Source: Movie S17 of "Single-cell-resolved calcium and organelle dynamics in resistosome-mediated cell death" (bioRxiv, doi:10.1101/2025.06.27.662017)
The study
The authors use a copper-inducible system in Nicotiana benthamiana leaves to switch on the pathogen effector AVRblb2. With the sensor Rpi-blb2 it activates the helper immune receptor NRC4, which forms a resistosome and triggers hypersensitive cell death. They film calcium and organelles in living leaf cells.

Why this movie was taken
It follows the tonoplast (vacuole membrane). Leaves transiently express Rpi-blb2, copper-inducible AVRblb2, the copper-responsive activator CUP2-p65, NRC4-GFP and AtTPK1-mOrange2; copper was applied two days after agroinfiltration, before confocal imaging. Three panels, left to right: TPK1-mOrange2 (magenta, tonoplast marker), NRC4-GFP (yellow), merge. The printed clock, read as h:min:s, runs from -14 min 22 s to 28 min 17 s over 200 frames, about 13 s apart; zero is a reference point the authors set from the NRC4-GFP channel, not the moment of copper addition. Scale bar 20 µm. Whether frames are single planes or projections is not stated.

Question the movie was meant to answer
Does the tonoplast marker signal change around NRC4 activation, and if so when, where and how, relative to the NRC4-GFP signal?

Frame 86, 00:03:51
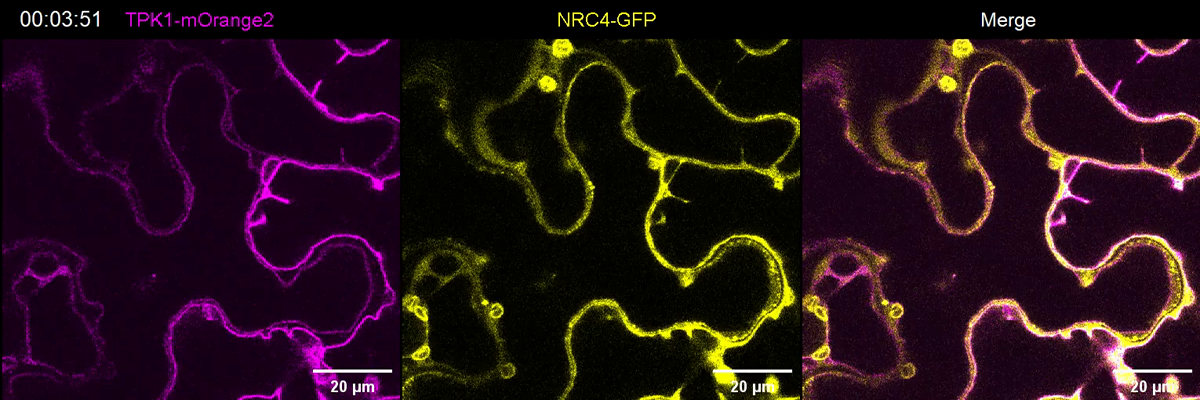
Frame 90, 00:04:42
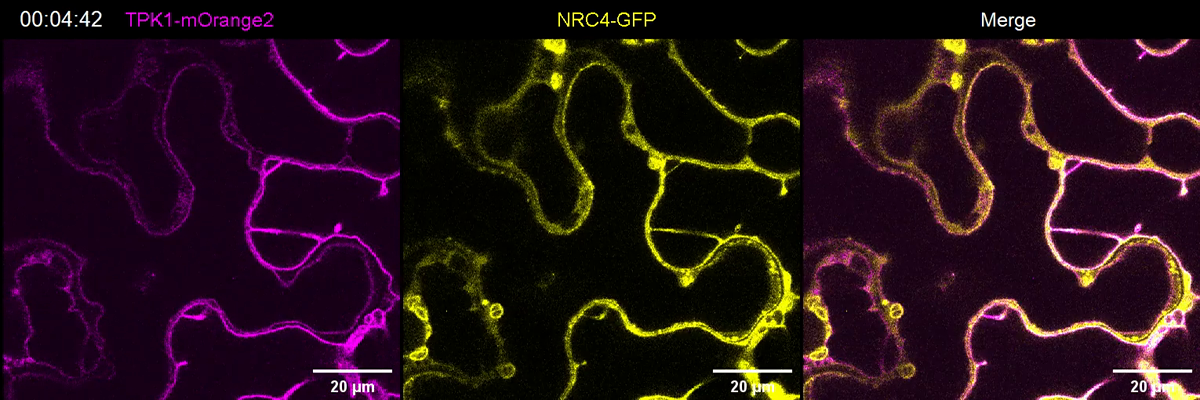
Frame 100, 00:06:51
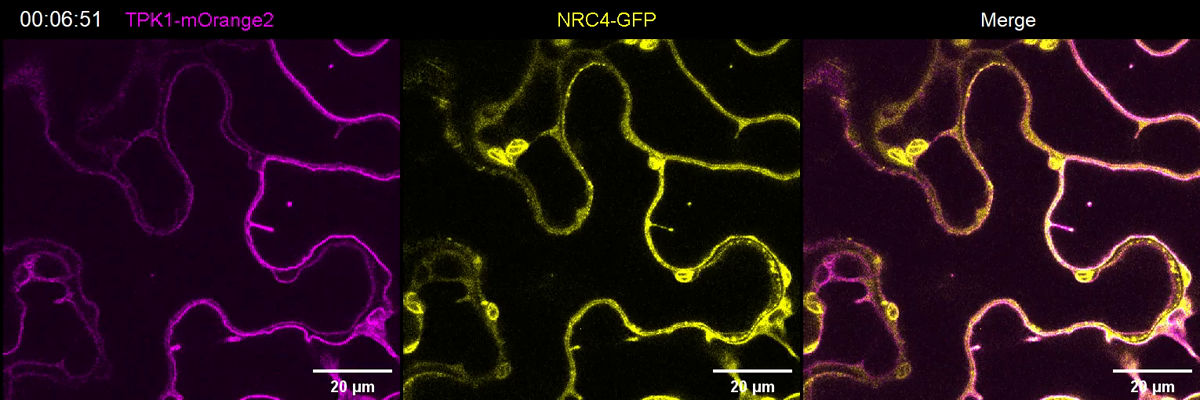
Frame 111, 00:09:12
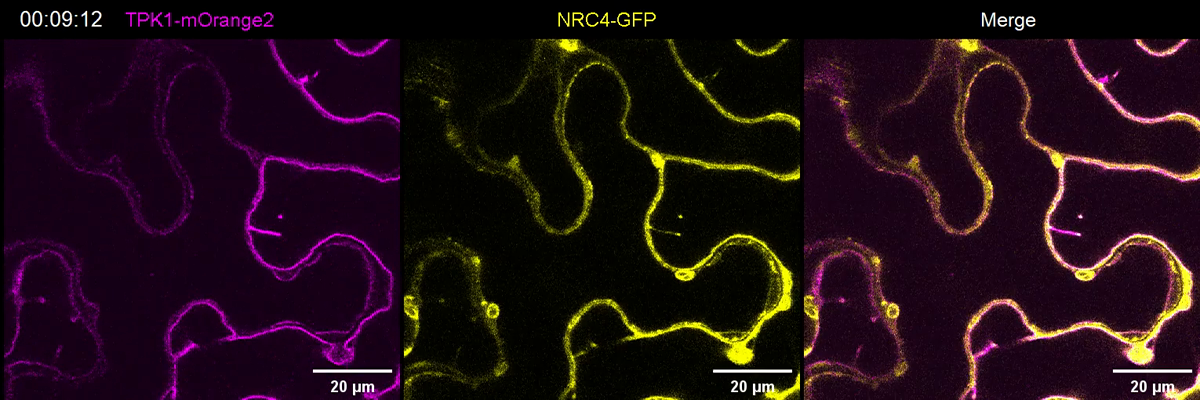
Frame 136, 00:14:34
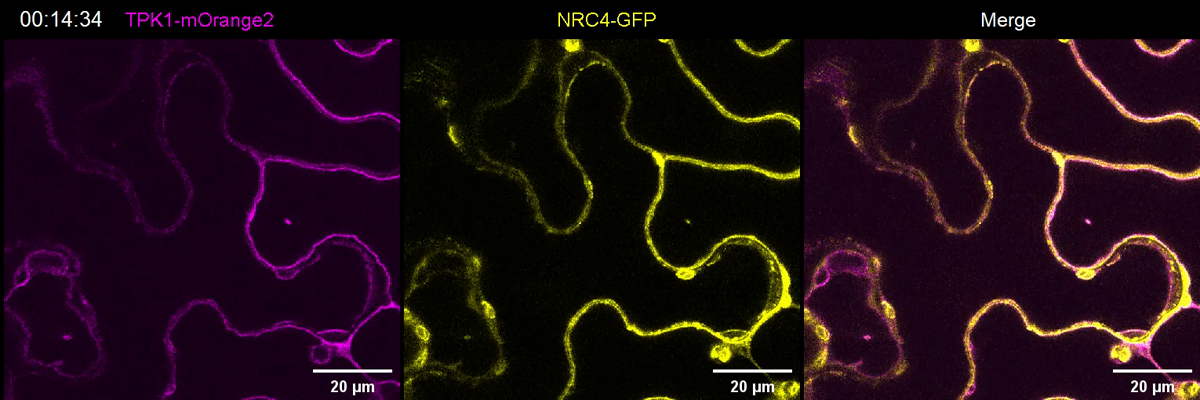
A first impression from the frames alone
The vacuole retreat separates the two membranes enough to show NRC4 grains mostly on the wall side, not on the tonoplast. Seen: grains gather along the dark wall line, while the displaced inner TPK1 membrane carries few. Diffuse NRC4 between them falls (by about a third by 09:12 in the notes), and the inner part of the layer becomes NRC4-poor. Established: related helper resistosomes act at the plasma membrane. Inference: cytosolic receptor condenses toward the plasma membrane, so the tonoplast change is probably indirect. There is no plasma membrane marker, and some grains lie within the layer, so ER or organelle association remains possible.

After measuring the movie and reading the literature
Most immune receptor grains form near the wall
In one dying leaf cell whose vacuole membrane had drawn back from the wall, 16 of 20 bright grains of the immune receptor NRC4 first appeared nearer the wall than the vacuole, which fits the outer-membrane site already reported, although a few lay inside the gap or by the vacuole.

The tests that would settle this claim could not be run: there is no plasma membrane or ER marker here, no z information, and the best repeat, Movie S23, was refused by the movie limit. What follows is one cell.

When the NRC4 resistosome switches on, does the receptor gather at the outer membrane or also at the vacuole? Normally the cytoplasm is too thin to tell. Here the inner TPK1 membrane withdraws in one lobe and the layer thickens from about 1.5 to 3.3 um.

Counting each bright grain once, 12 of 15 in the right arc first appear nearer the wall than the tonoplast (6.6 expected, p 0.005). A second pocket of the same lobe gives 4 of 5 (p 0.10). The 7 earliest in the right arc are all wall-side. Artificial bright spots are found at least as well beside the tonoplast, so the bias is not detector blindness, though faint grains could be missed. TPK1 is not raised at grains. Grains are fixed streaks while the tonoplast drifts back toward them, so most are not carried by it.

Evidence against a clean picture: 6 of 20 grains first appear 1 um or more from the wall line, 3 of 20 lie within 0.5 um of the tonoplast trace, and that number is not significantly low. Two of the four latest right-arc grains are beside the tonoplast. The wall bias is clear early and not significant in later single windows.

Diffuse NRC4 in the inner layer falls by about a third or more by frame 110, but the wall side falls too, and the integrated signal in the plane drops about 40% with no wall-side gain. Scaled to layer thickness, the inner-to-wall ratio is unchanged through frame 130. This shows loss, not transfer to the membrane.

Inference: most grains are at or just under the plasma membrane, and the tonoplast is not their main site. Whether the tonoplast change is indirect is untested. Interior grains may sit on ER remnants or on a sloping outer membrane.

None of the five movies opened resolves both membranes side-on. They do show NRC4 leaving the cytosolic pattern and patches in the plane of plasma membrane markers. The paper already reports immobile plasma membrane puncta and earlier membrane enrichment and crops this movie to another wall. Activated NRC2 puncta were already placed frequently at the plasma membrane. What is new is only the geometry. Imaging plasma membrane and ER markers in such a lobe would settle the interior grains.

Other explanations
(1) Grains on cortical ER remnants or stopped organelles. For: ER fragments into immobile bodies at the same time (Fig. 6A), and interior grains exist. Against: HDEL and NRC4 streaks look largely separate by eye in S11B-C. Not tested here. About 0.18 for most grains, 0.4 for the interior ones.
(2) Oblique section: interior grains lie on a sloping outer membrane. For: the inner TPK1 line broadens late. Against: the wall line stays sharp. No z data. About 0.4 for the interior grains.
(3) Grains on the tonoplast. Against: 16 of 20 start nearer the wall, and they do not follow it. For: 3 of 20 are at the trace, 2 of them late arrivals. About 0.05 for most grains; a minority is possible.
(4) Glare from the neighbour's saturated cytoplasm: it should fall off smoothly, but there is a dark trough and then a separate rim and spots. Under 0.05.
(5) Focus drift or bleaching: lateral drift small and reference wall not falling steadily; axial drift cannot be excluded.

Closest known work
PMC9975940 (opened, passages) is nearest: activated NRC2-GFP moves from cytoplasm to puncta that frequently co-localise with a plasma membrane marker, with membrane fractionation. Same: helper receptor relocation. Different: NRC2 with a cell-death-dead mutant, no tonoplast marker. What is left as new: only the position of NRC4 grains against a withdrawn tonoplast, in one cell.
PMC9975942 (opened, passages): NRC2 in membrane fractions; cites Duggan et al. 2021 (not opened) for NRC4 relocation to the plasma membrane.
PMC10410763 (listing only): NRG1 oligomers largely at the plasma membrane.
PMC11467418 (opened, passages): contrast, PML5 acts at Golgi and tonoplast, so tonoplast assembly by an immune receptor is possible.

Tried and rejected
Loose spot threshold: false spots before onset (4-7 in the right arc) and no tonoplast depletion. Window-by-window p values: windows resample the same immobile grains, so replaced by one count per grain. Claim that grains are significantly absent from the tonoplast: dropped (3 of 20, not significant). Claimed lasting depletion of the inner layer: transient in absolute distance, absent in thickness-scaled profiles through frame 130. TPK1 excess at grains: none. Some grain tracks jumped across the wall (negative distances) and were discarded.

